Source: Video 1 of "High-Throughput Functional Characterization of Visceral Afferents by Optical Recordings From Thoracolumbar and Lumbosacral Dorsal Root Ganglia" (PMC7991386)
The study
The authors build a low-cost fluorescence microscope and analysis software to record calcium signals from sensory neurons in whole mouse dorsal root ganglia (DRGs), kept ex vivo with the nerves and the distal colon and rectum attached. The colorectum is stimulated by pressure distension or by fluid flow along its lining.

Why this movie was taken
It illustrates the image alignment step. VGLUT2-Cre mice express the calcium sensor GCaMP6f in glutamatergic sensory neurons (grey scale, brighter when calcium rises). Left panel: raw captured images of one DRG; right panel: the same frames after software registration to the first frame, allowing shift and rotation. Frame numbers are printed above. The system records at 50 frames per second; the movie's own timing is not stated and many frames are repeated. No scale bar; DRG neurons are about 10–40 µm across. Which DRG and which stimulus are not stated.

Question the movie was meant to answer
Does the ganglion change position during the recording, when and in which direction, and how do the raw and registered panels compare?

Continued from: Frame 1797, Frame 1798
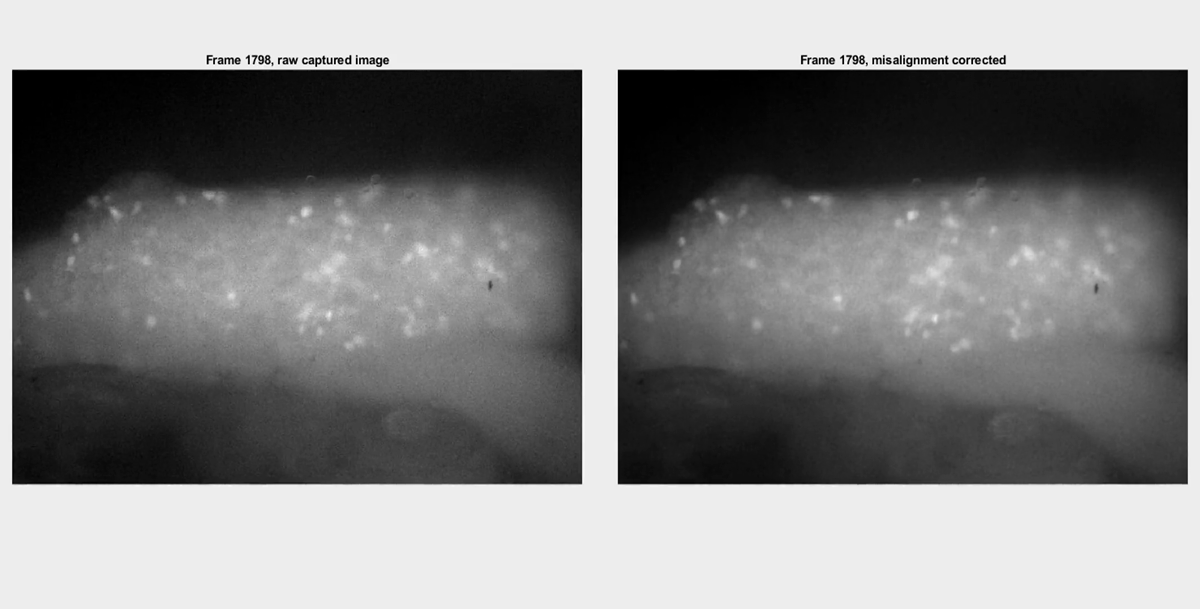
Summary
Sensory neurons in the ganglion join the gut wall to the spinal cord. Spikes from peripheral endings can invade their somata and raise calcium, which GCaMP6f reports. Here the ganglion was displaced four times and a few neurons responded. Assuming printed numbers are camera frames at 50 per second, loads began abruptly near frames 88 (2 s), 470 (9 s), 1050 (21 s) and 1244 (25 s), and ended near 380, 768, 1148 and 1540. Three therefore lasted about 6 s and the third about 2 s. The first two moved the ganglion by about a third of a soma width, the third by two and the fourth by nearly three. A soma near the blunt end brightened in every load, by about 6, 18, 16 and 23%, and returned to baseline after each. A dimmer soma toward the tapered end rose with at least the last three. One tapered-end soma fired only early in the first load and another only late in the fourth. Damped returns fit elastic nerves and connective tissue, but stage or bath movement could look similar. The ganglion ended near rest at frame 1798 (36 s).

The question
Yes, the ganglion moves, and the movie answers this clearly. It shifts repeatedly toward its free edge, across its long axis, with a smaller slide toward its tapered end, and returns each time. The large displacements fill frames 1051–1165 and 1244–1560; smaller ones fill 88–385 and 470–700, with slow drifts of a quarter width or less around 930–1040 and 1650–1798. Translation dominates, but the large pulls also turn the ganglion by about half a degree and shift its blunt end in depth. Raw and registered somata nearly coincide at frames 1, 700 and 928. In the large pulls the raw somata sit two to three widths away, while registered ones stay near reference: mostly within a tenth of a width across the axis at the tapered end, but off by a quarter to two-fifths at the blunt end. Registration therefore removes most, not all, of the movement, and cannot undo the focus change. The movie does not identify the cause.

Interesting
First, the blunt-end soma behaves like a distension-sensitive afferent. It rises 0.4 s or more after most loads begin, stays bright after the tissue has recoiled, then fades over about a second, and its strongest response goes with the largest load. Earlier work on this preparation used 5 s pressure steps of increasing strength (PMC6513768), which would fit. I am confident that it is calcium, not movement, and moderately confident that the gut stimulus drives it. Recording gut pressure alongside, or cutting the distal nerve, would test it.

Second, many blunt-end somata brighten in exact step with the large pulls as a surface particle blurs. That is probably depth change, and could pass for a population response. Confidence is fairly high. Fast depth imaging with a calcium-insensitive fluorophore would separate them.

Third, during the fourth load the ganglion crept, eased over seconds, then recoiled quickly while the responding soma stayed bright. The tissue or gut may have yielded under a held pressure that was then switched off. I am confident of the motion, not the cause. Gut muscle is a weaker candidate if, as in the earlier preparation, the bath contained nifedipine (PMC6513768). Gut video and nerve tension would test this.

